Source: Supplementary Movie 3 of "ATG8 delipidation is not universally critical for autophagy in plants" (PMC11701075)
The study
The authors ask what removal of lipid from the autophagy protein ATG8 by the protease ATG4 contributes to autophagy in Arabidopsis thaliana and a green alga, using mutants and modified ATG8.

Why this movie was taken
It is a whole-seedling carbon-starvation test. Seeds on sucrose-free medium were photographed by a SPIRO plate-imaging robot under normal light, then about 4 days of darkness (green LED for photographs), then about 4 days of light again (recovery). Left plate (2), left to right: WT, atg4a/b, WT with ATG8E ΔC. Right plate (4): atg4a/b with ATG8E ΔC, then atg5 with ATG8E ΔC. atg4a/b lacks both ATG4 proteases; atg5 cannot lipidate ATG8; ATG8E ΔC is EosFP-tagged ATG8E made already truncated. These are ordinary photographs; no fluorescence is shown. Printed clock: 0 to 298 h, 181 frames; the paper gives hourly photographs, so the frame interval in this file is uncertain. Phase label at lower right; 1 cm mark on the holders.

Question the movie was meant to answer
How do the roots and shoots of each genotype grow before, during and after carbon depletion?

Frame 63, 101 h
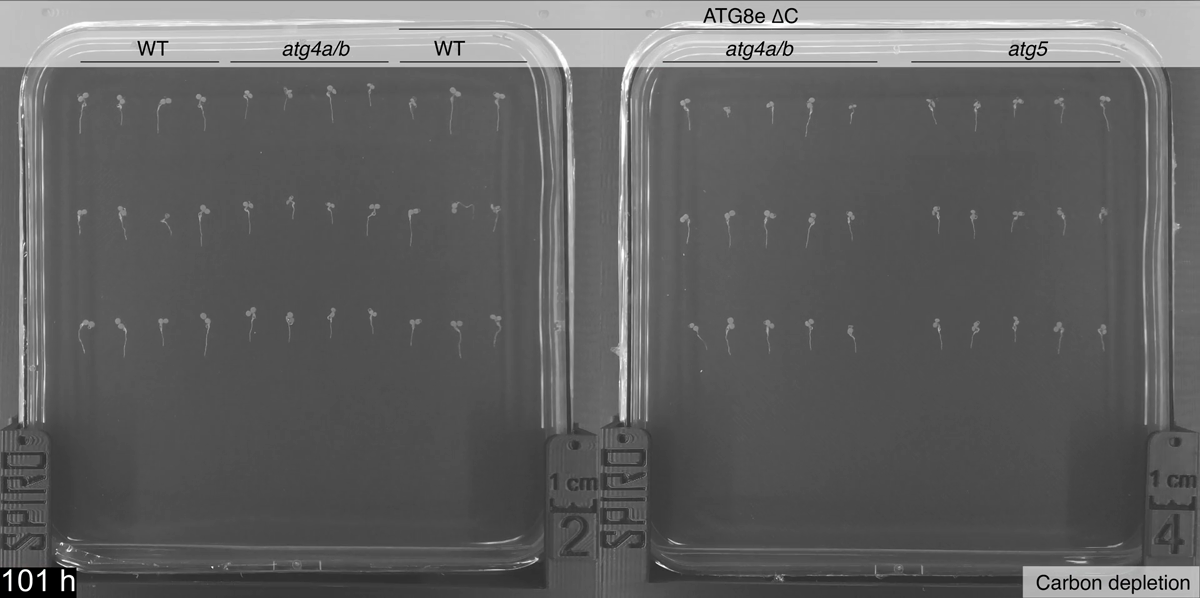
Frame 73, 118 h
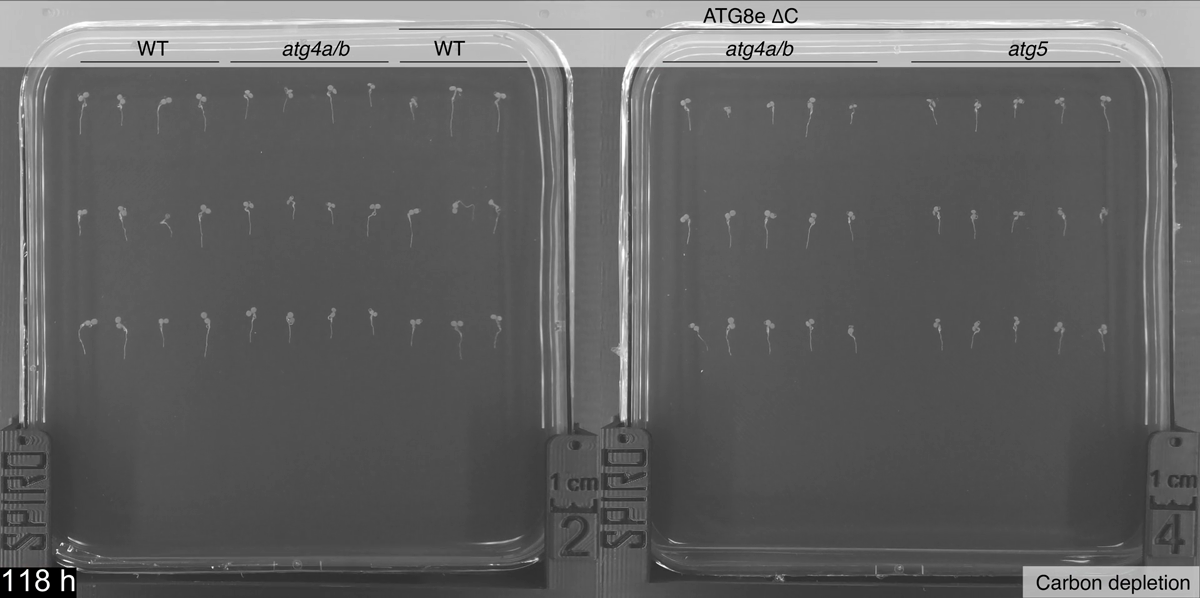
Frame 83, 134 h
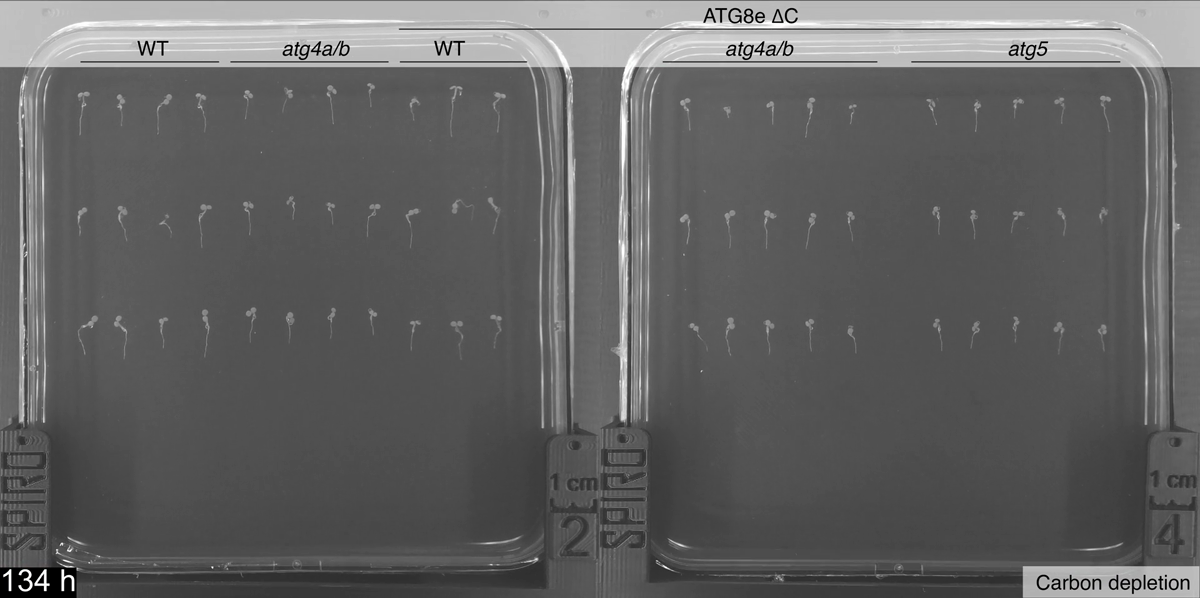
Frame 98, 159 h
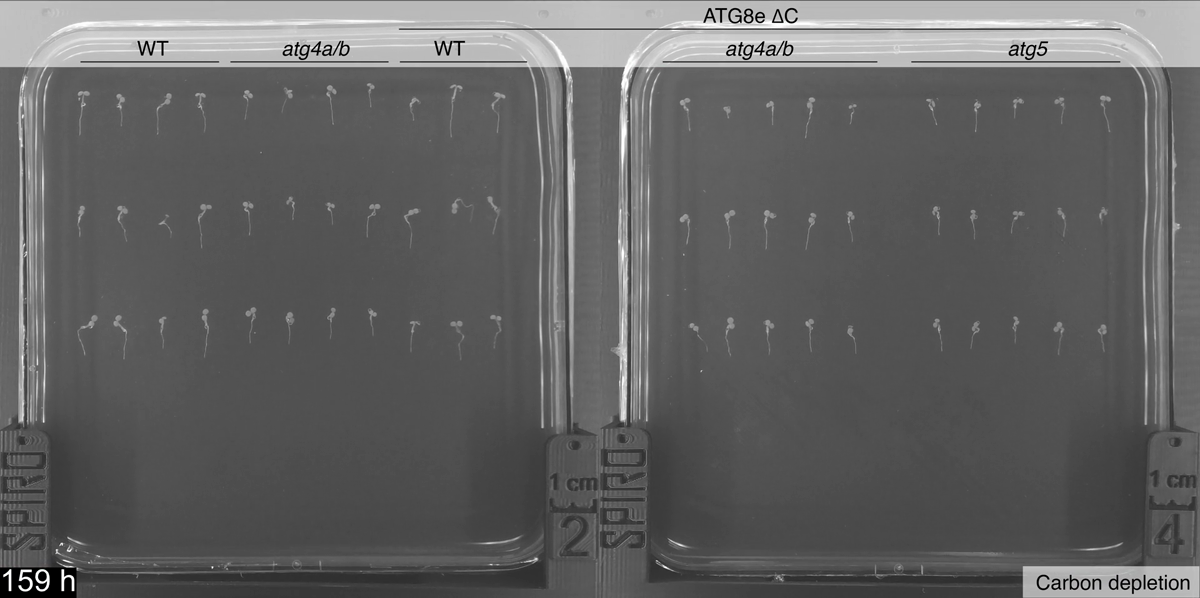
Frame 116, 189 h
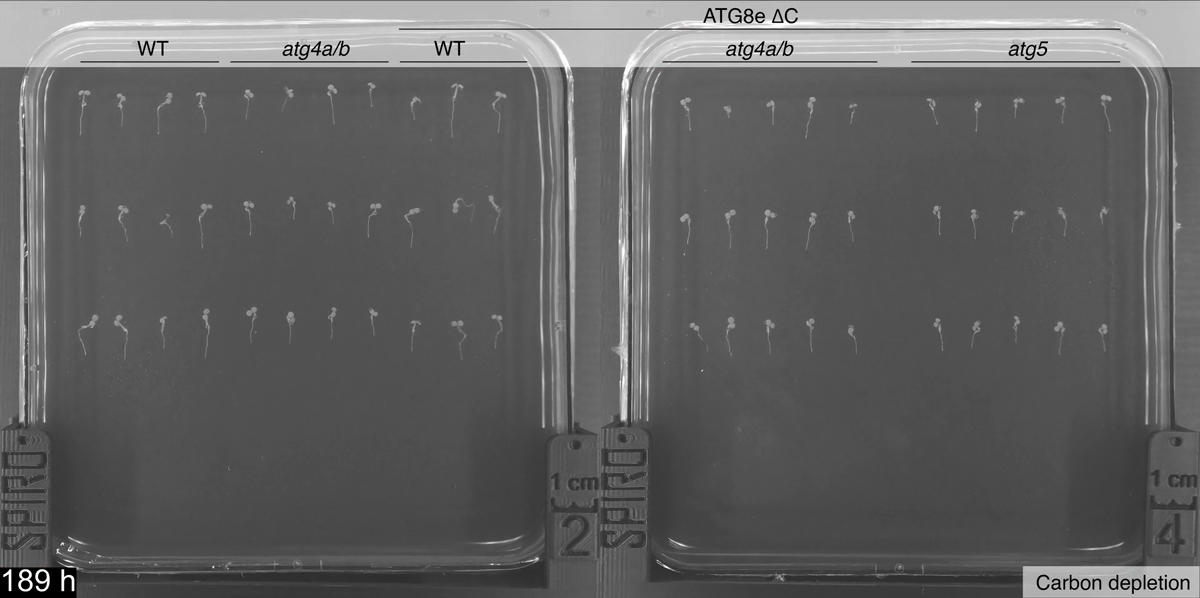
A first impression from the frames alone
WT hypocotyls bend and lift in prolonged darkness while ATG4- or ATG5-deficient shoots stay still, and pre-trimmed ATG8E does not restore the movement. During the dark phase, my notes count shoot movement in 14 of 20 WT seedlings but only 3 of 41 seedlings of the other lines. In the close-up, two WT with ATG8E ΔC shoots rise and straighten between 101 and 134 h, while the neighbouring atg4a/b shoots keep their posture. This is the earliest visible genotype difference, about three days before roots separate. It also breaks the rescue pattern: ATG8E ΔC restores root regrowth in atg4a/b but not this movement. Darkness is known to stabilise PIFs and promote hypocotyl elongation. Inference: the response may need fuel from autophagy during the first day of starvation, an ATG4 function not replaced by trimmed ATG8E (delipidation, or processing of other ATG8 isoforms), or it may reflect a seed-batch or posture difference.

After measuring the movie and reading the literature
Autophagy-deficient seedling shoots freeze in prolonged darkness
In one experiment, all 21 normal seedlings changed shoot shape during four days of darkness, while all 42 seedlings lacking ATG4 or ATG5 stayed almost motionless, including 15 ATG4-less seedlings carrying a pre-trimmed ATG8 protein that later restored their root regrowth.

The decisive controls are missing: plate 4, which holds the rescue line, has no wild type, and there is one experiment, no sugar-fed dark plate and no second carbon-starvation movie. With that said, the observation is strong.

The movie asks which seedlings regrow roots after four days of darkness. A shoot response appears earlier, during darkness. I compared each of 63 shoots with itself from start to end of the dark phase. All 21 wild-type seedlings, with or without trimmed ATG8E, changed more than any of 42 mutants. An overlay shows it directly: roots superimpose everywhere, wild-type shoots do not, mutant shoots do. Plain atg4a/b (0/12) stands between two responding wild-type groups on one plate, so lighting, drift and plate cannot explain that part.

The response is delayed. A few wild-type shoots move within hours of lights-off (94-96 h), most at about 115-145 h, then stop. On average it includes growth: wild-type seedlings lengthen about 3 px (0.6-0.7 mm) more than mutants without a clear difference in root-tip advance. Individual gains overlap (AUC 0.88), so shape change is certain and elongation is a group tendency. 'Lift' is inconsistent: some shoots buckle sideways.

Mutants began slightly shorter and changed less in the light, so this is not the earliest genotype difference. Yet among seedlings of equal starting length (10 v 23) the score is 0.19 v 0.022, and matching light-phase activity as well (5 v 15) leaves no overlap.

The striking part is the rescue line. Roots of atg4a/b with trimmed ATG8E regrow like wild type (24 v 25.5 px; plain atg4a/b 5, atg5 line 3). In recovery its shoots outmove the atg5 line on the same plate (p = 6e-5), but in darkness 0/15 respond. The paper shows rescue of recovery roots and leaf area; I found no dark-phase shoot measurement in its text, Fig. 4 or Supplementary Fig. 7.

Best reading, inferred: starved shoots need autophagy to keep growing in the dark. The nearest opened paper reports this for ATG5 and ATG7 in low blue light. Work linking dark growth arrest to BZR1 loss, partly by autophagy, would suggest the opposite. Failure of trimmed ATG8E may mean delipidation, another isoform, weak or slow rescue, seed quality, or the plate; no measurement here separates them. Accession is excluded by the Methods. The test: all five lines on one plate, size-matched seed, with and without sucrose, hypocotyl length measured through the dark phase.

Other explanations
1. Plate effect for the non-rescue (about 35%). For: plate 4 holds only atg4a/b+ΔC and atg5+ΔC, no WT, and later shows a spreading cloudy growth. Against: on plate 4 atg4a/b+ΔC shoots move in recovery more than atg5+ΔC (p = 6e-5) and their roots regrow, so the plate does not block movement then; darkness itself remains untested. It cannot explain plain atg4a/b on plate 2.
2. Smaller or lagging mutants with less reserve at lights-off (about 20% as main cause). For: shorter start, less light-phase change, size matters within WT. Against: matched subsets, though small (10 v 23; 5 v 15), keep a complete or large gap; at 66-90 h plain atg4a/b changed nearly as much as WT (0.31 v 0.35).
3. Seed batch or maternal quality (about 15%). For: no batch matching in the text read, one experiment. Against: the rescued line later performs normally. Not excluded.
4. Accession difference (under 3%). Methods: Col-0 unless stated; the Ws alleles were used for protoplasts.
5. Drift, lighting, splices or registration (under 2%). Same-plate neighbours are the control; roots superimpose while WT shoots do not.
6. Starting posture (under 5%). WT with upright, sideways and folded starts respond.

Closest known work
Nearest: PMC9550796 (opened): atg5-1 and atg7-2 hypocotyls elongate less than WT in shade, most strongly in low blue light, which triggers starvation responses and autophagy. Same: autophagy needed for hypocotyl extension when carbon is short. Left as new: continuous darkness after growth in light, ATG4 loss, near-complete loss of shoot movement, and absence of the response in the trimmed-ATG8E line.
PMC8153450 (opened): describes shoot growth arrest in sugar-starved darkness through BZR1 loss, partly by autophagy; this would predict more growth in atg mutants, opposite to the movie. Its primary source PMC5126233 was unavailable.
PMC12450472 (opened): ATG8A or ATG8H rescues survival of carbon starvation, only ATG8A nitrogen starvation; no hypocotyl data found.
PMC8999498 (opened): reference titles only.
PMC11701075 is the source. Searches in checks gave nothing closer; subscription papers on etiolated atg seedlings could not be checked.

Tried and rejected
Top rise as the measure: too coarse, and some WT+ΔC hypocotyls buckle sideways. First shape score: overlapped slightly because of misalignment; replaced by better alignment (repeated in 41). Length gain as a per-seedling classifier: fails, individuals overlap. Time-course run with heavy upsampling gave no output; replaced by a check. Movie 2 night measurement: bands misplaced, not used. 'Earliest genotype difference': rejected. Accession rival rejected.

